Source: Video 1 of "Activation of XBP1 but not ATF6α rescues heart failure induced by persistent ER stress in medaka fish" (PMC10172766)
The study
The authors work with medaka fish carrying a disrupted AXER gene, which encodes an ATP/ADP exchanger in the membrane of the endoplasmic reticulum (ER). Losing it is meant to lower ATP inside the ER and put the embryo under ER stress from fertilization. They examine development and the circulation, and test whether switching on particular branches of the unfolded protein response changes the outcome.

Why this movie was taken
It belongs to a series of recordings of the caudal vein above the yolk at 5, 6, 7, 8 and 9 days post-fertilization (dpf), in AXER +/+ and AXER −/− fish. This one is an AXER +/+ (control) fish at 5 dpf; medaka hatch at 7 dpf. It is a single colour transmitted-light view from a stereomicroscope, with no fluorescent marker described; the paper follows blood flow in this vein by the movement of red blood cells. Scale bar 75 µm. No clock is printed, and the frame interval is not stated for this movie.

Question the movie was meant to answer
How does blood move through the caudal vein above the yolk in a control fish at this stage?

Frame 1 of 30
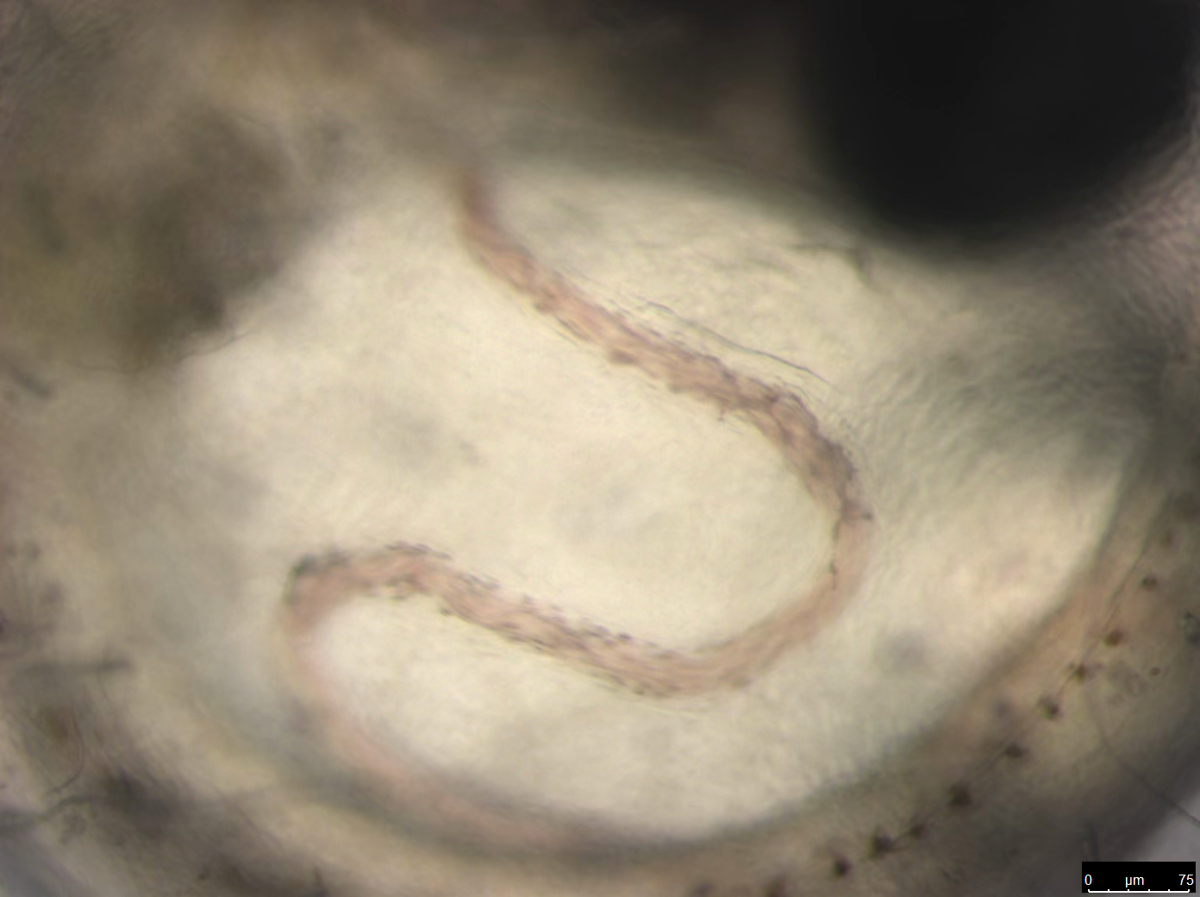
The vein links the embryo's body to the heart over the yolk surface, and red cells already fill it in this 5 dpf control embryo. In medaka, large yolk veins connect the embryonic veins to the heart (PMC6603046), so this vessel should return blood to the heart's inflow end. The endothelium forms the tube and haemoglobin in the erythrocytes supplies the contrast, so the column of cells itself outlines the lumen. Yolk veins in fish embryos are also thought to help with gas exchange and with taking up yolk nutrients.

Here the erythrocytes form an unbroken column roughly 35–40 µm wide through both bends, with no empty stretch or obvious clump. Streaks run along the vessel axis, which fits cells moving during the exposure, but one frame cannot give direction, speed or pulse. Many of the small dark flecks along the straight limbs are probably erythrocytes at the edge of the stream; the larger dark patches at the bends may be pigment cells on the vessel. The large dark body beside the yolk is probably the pigmented eye.

With AXER intact, ATP import into the ER should be normal, so this fish sets the baseline. The coming frames test whether red cells pass steadily, in pulses, or stall.

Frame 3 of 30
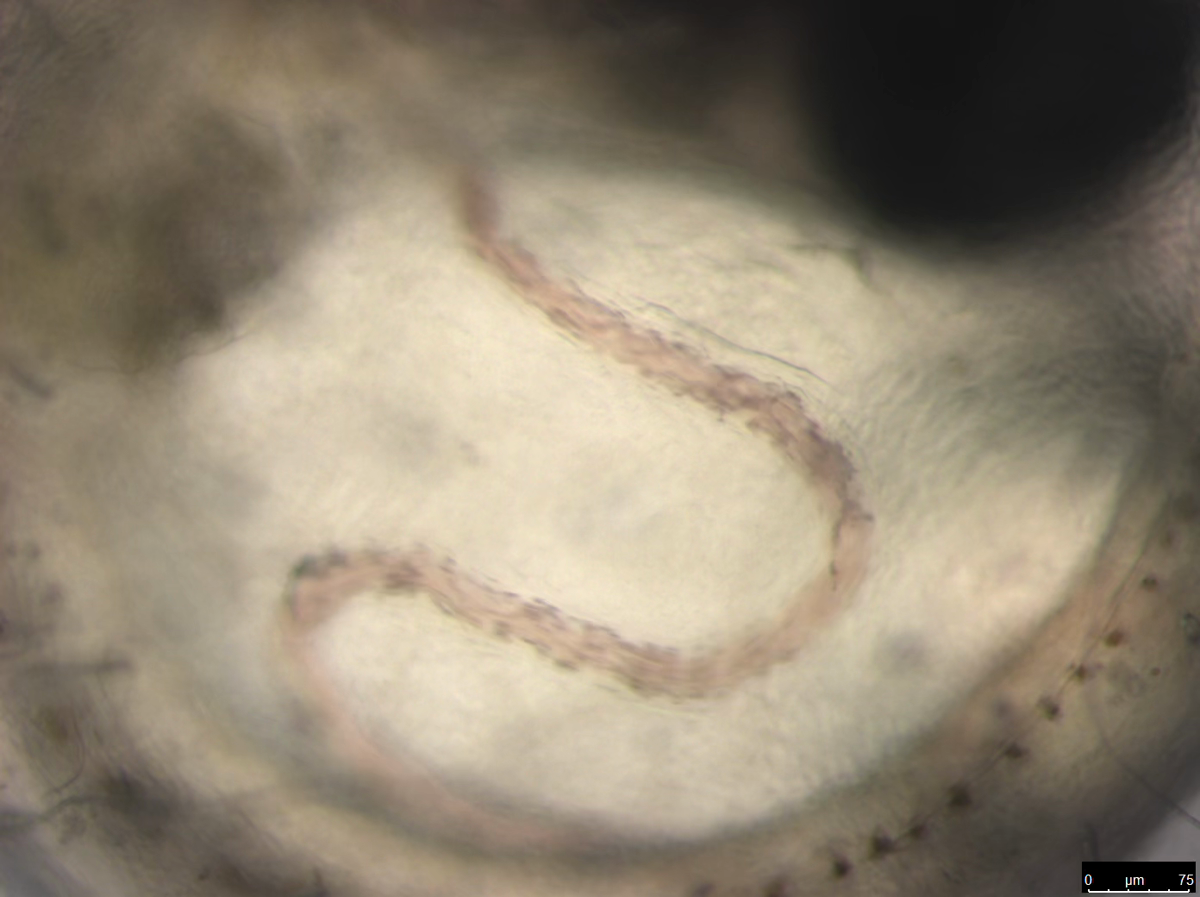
Blood flows one way through the vein: erythrocytes come out of the tissue bordering the yolk, run along the upper limb to the bend nearest the eye, then along the lower limb toward the far bend. The pattern of cells in both limbs shifts in that direction from each frame to the next, while the wall, bends and calibre stay put. The flecks at the edge of the straight limbs shift too, so most are red cells at the margin of the stream. Some marks hold their position, mainly at the two bends, and are probably pigment or wall structures.

The packed core moved about 75 µm between the first two frames and about 60 µm in the next interval, with the cells beside the wall covering roughly 40 µm in each. Drag at the endothelium, as in laminar flow, would explain that difference. In the middle frame the lower limb also looks smoother and more streaked, then grainy again with separate cells, as a brief acceleration would produce. One such change is too little to claim a pulse. The column never breaks or empties, which argues against a stall and fits an open, well-filled vessel in this control.

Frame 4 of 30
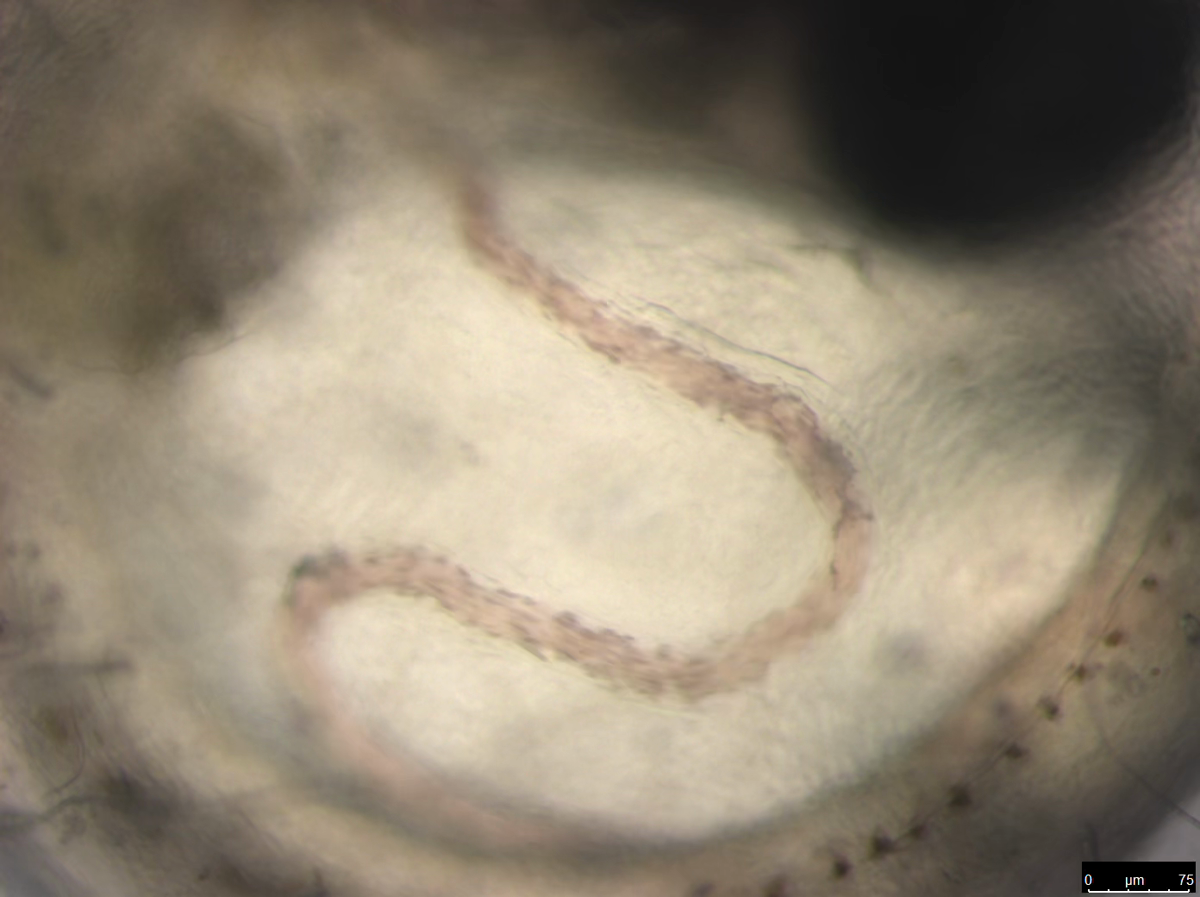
Blood keeps flowing through the vein without a break, but more slowly: the core of the stream moved only about 52 µm in this interval, against about 75 µm at the start of the movie. The two limbs slowed together, as one tube carrying the same flow should. Along both limbs the erythrocytes shift toward the far bend, while the column stays continuous and about the same width, so the endothelial tube shows no sign of narrowing or emptying.

A small projection on the inner wall of the upper limb and dark material around the upper bend stay in place, and are probably pigment or part of the vessel wall. Red cells lingering in the slow layer beside the endothelium are unlikely there, because the cells at the edge of the stream still travel about 30 µm between frames.

The lower limb still shows short streaks along its axis, consistent with cells moving lengthwise. A slowing from the first interval to this one could be part of a heartbeat-driven pulse, but it needs to repeat before it can count as one.

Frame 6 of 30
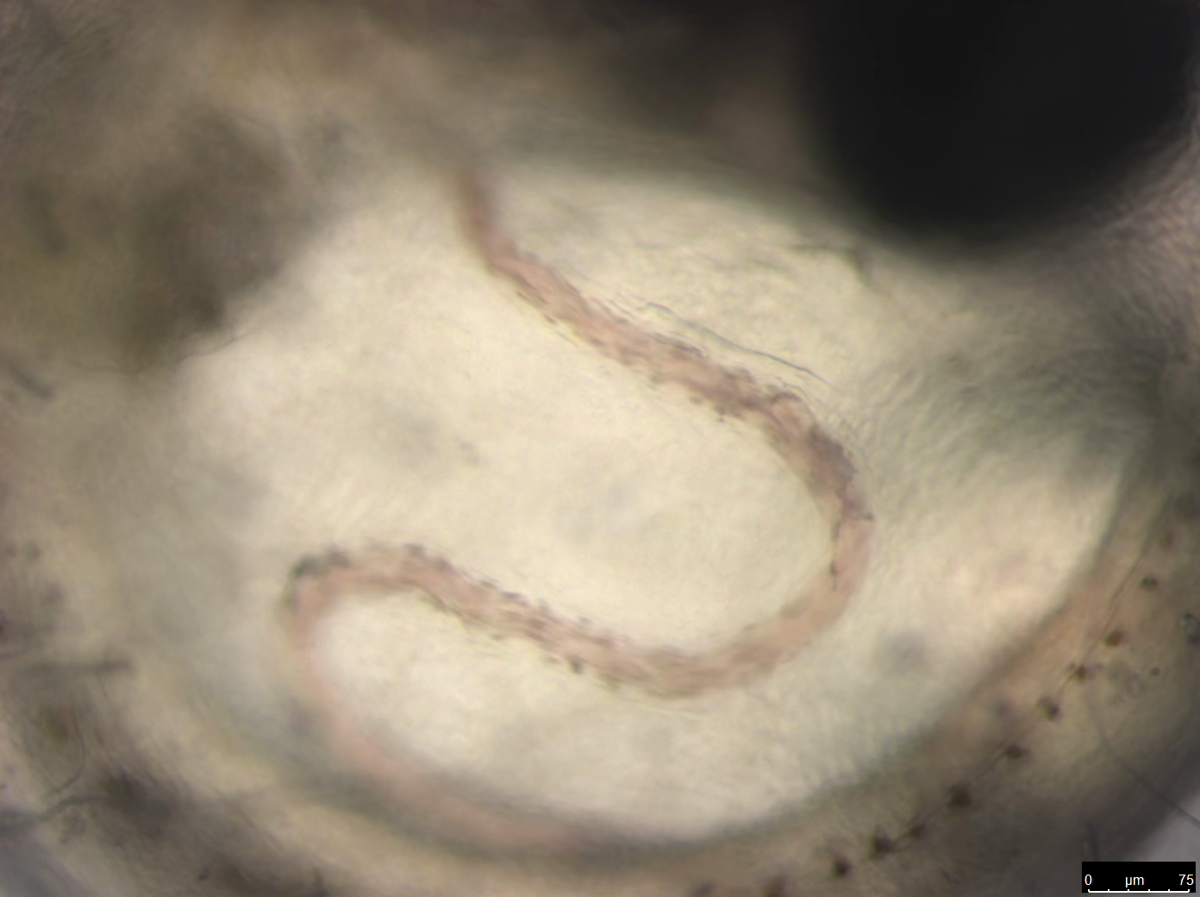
Blood speeds up again in the full vein, and the erythrocytes show how speed varies across the lumen. The core moved about 60 µm and then about 71 µm per frame, while cells beside the wall covered roughly 35 to 40 µm. In the lower limb, cells at the edges of the stream appear as separate short flecks, while those in the core merge into a smoother band. Both fit laminar flow, in which drag at the endothelium slows the outer cells and the central ones travel far enough during an exposure to blur. Overlap of many cells through the thicker centre of the tube may add to the smooth look.

The marginal flecks are carried downstream, so the cells nearest the wall are moving rather than sticking to the endothelium. The dark patch and short spur at the upper bend still hold their places, which strengthens the case for pigment or wall structure there. Fast, slow and fast again is what a heartbeat would do to the stream, though one cycle shows no rhythm yet. The column neither breaks nor narrows, so there is still no sign of a stall.

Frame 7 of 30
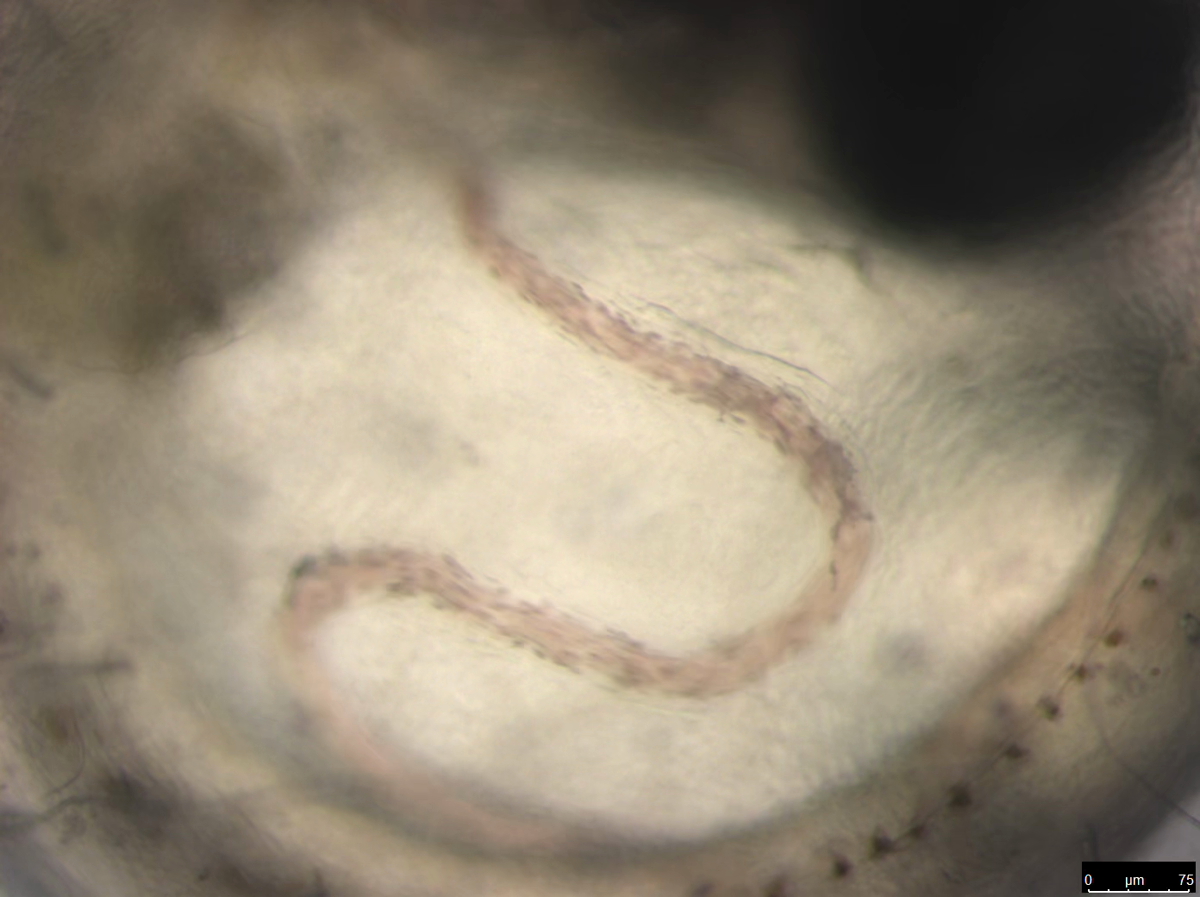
Blood flow through the vein continues but has eased, with the core moving about 60 µm in this interval after about 71 µm in the one before. The column stays full and its width unchanged. The clumpy flecks that lined the inner edge of the lower limb have been replaced by other cells, so the stream near the endothelium is still being renewed. The small spur on the inner wall of the upper limb again holds its place, as expected of pigment or wall.

Separate, elongated cells now also show within the core of the lower limb, as slower movement during the exposure would allow. The centre is still faster than the edge, where cells moved only about 31 to 36 µm. Many flecks are roughly 10 µm long and lie along the vessel. Fish red cells are flattened ovals, so these are probably single cells seen edge-on and aligned by the flow; the streaks I attributed to motion during exposure may partly be cell shape.

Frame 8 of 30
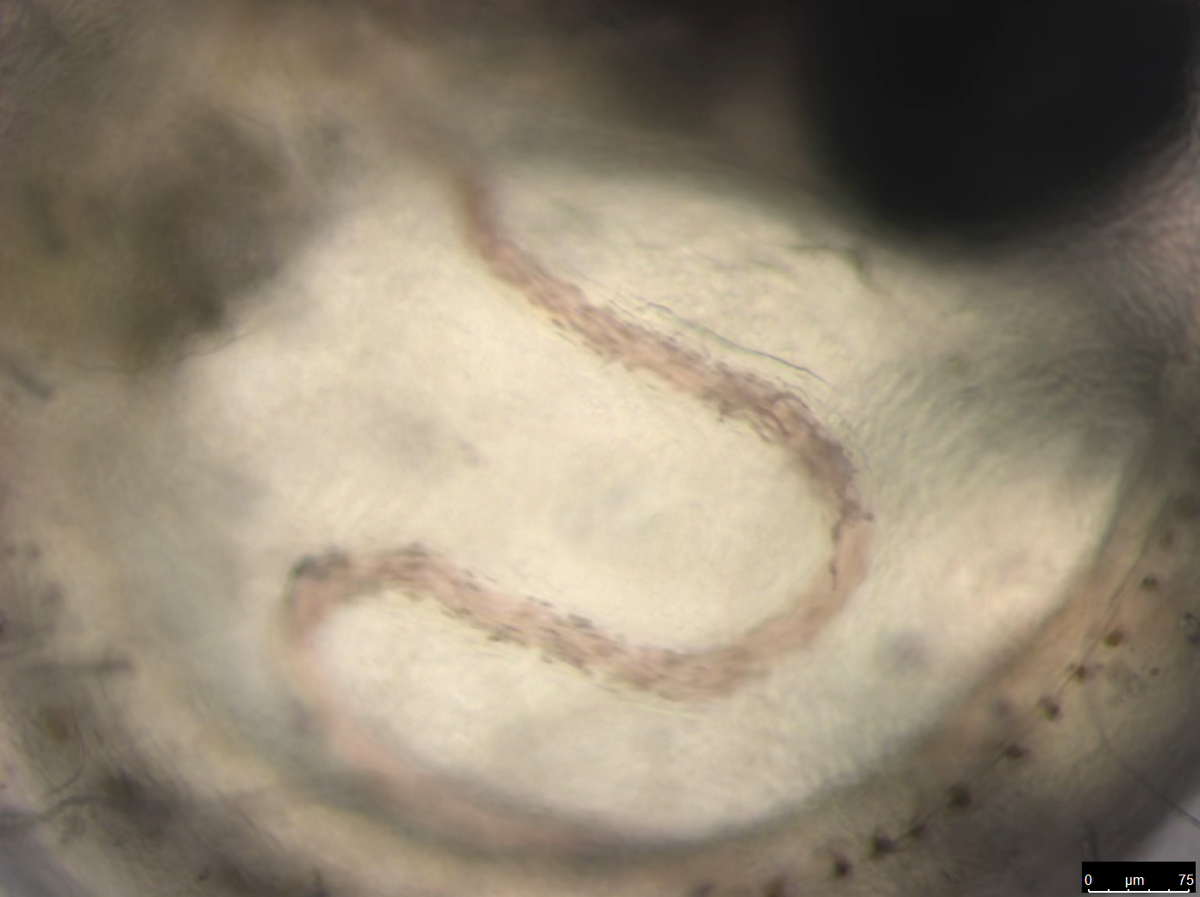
Blood keeps passing through the filled vein, now at its slowest so far: the core moved about 51 µm and the cells beside the wall about 30 µm in this interval. That is close to the slow interval before frame 4, so the stream has now slowed twice, four frames apart. Near the wall of the lower limb, erythrocytes again stand out as separate, elongated cells beside a smoother, denser core. Several lie slightly outside the main column, with pale gaps between them and it. The endothelial tube is therefore probably a little wider than the packed stream, with a plasma-rich layer holding few cells next to the wall. Such a layer is known from other small vessels, where flow tends to move red cells toward the centre, though here cells above or below the focal plane could give the same look.

The core looks smooth even in this slow interval, so texture is only a rough guide to speed and chance cell packing must contribute. At the far bend of the lower limb, dark material now extends beside the fixed patch; it is probably a dense group of red cells arriving from the lower limb, and the column behind it neither backs up nor thins.

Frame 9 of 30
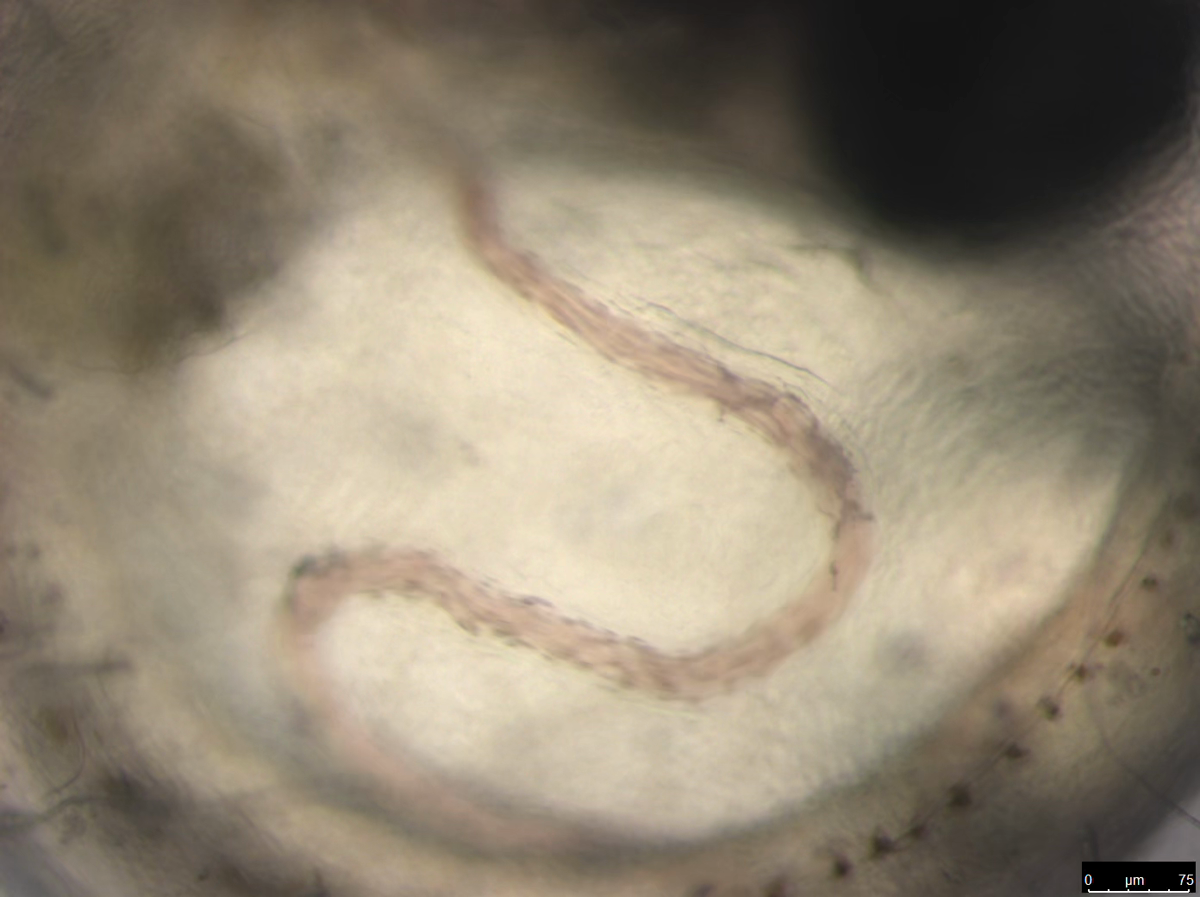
Red cells in both limbs are moving faster again: the core covered about 64 µm in this interval, up from about 51 µm. In the upper limb, the grainy packing of the previous frame has given way to smooth, parallel streaks along the vessel, many several times longer than the roughly 10 µm cells. Cell shape alone cannot explain streaks of that length, so the doubt I raised at frame 7 does not hold here; blur from motion fits better, though cells lined up end to end could look similar. The still-sharp spur on the inner wall argues against movement of the whole embryo.

The lower limb's core is also a little smoother, while separate cells remain visible at its margins, in new positions, where they moved about half as far as the core. The two limbs sped up by the same amount even though their textures changed unequally, as one tube carrying a single flow should. This is the third fast phase of the movie, after those at frames 1–2 and 5–6, so a heartbeat-driven pulse is becoming likely. The column stays full and unbroken.

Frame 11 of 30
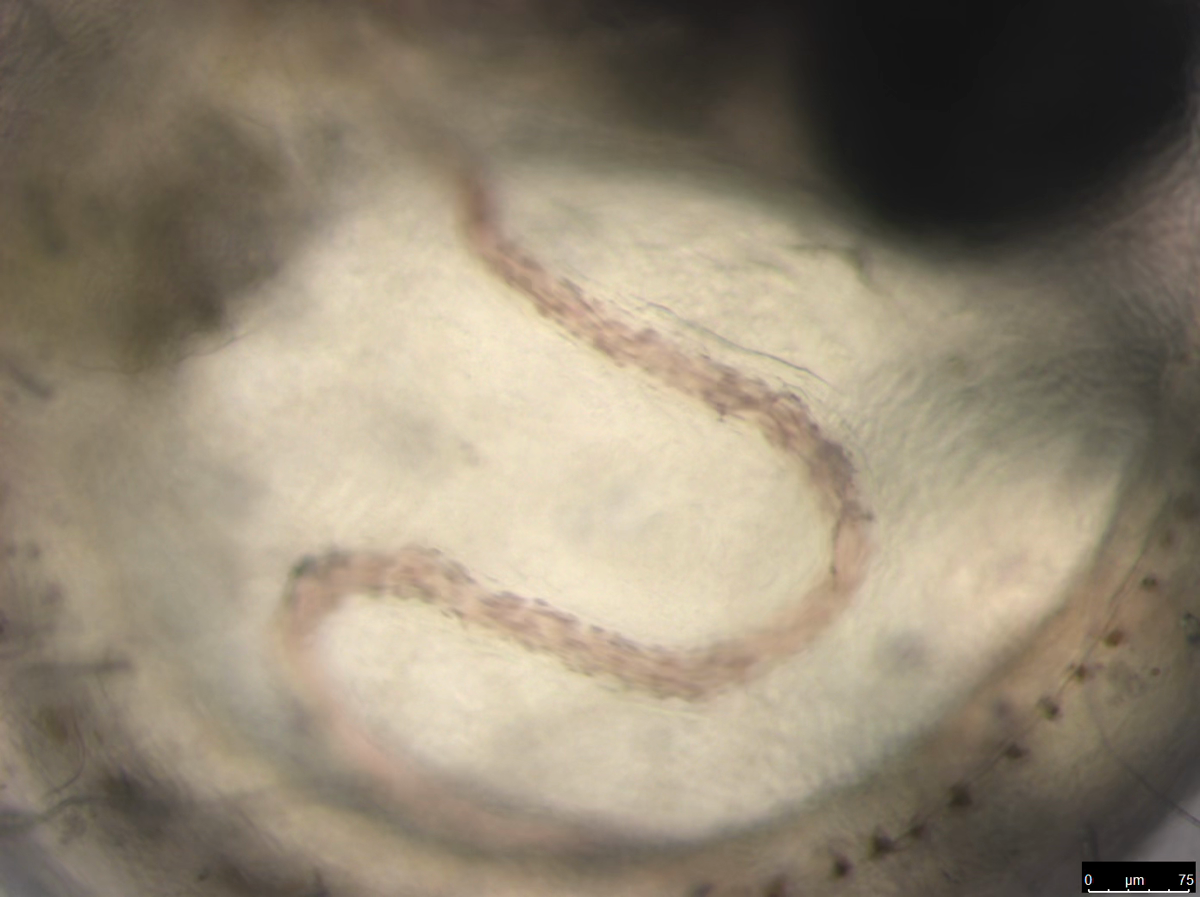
The red cells ran fast for one more interval and have slowed again: the core covered about 69 µm, then about 60 µm. In the upper limb, the long parallel streaks shorten in the next frame, and now the stream is grainy, with separate cells visible across most of its width. The lower limb shifts the same way, its smooth core giving way to short, distinct cells, as expected if both limbs are one tube carrying the same flow.

The speed now shows a rhythm, with fast phases around frames 1–2, 5–6 and 9–10, about four frames apart. Tissue beside the eye, probably over or next to the heart, jerks on the same spacing, at frames 3, 7 and 11. The heartbeat is therefore very probably the driver: pressure waves can reach embryonic veins, and the filling heart can draw blood in unevenly. Without a known frame interval the rhythm cannot be turned into beats per minute.

Slower does not mean stopped: the erythrocytes keep advancing toward the far bend, while the spur on the wall stays fixed. The column remains full and its width unchanged, so the change is in speed, not in vessel calibre.

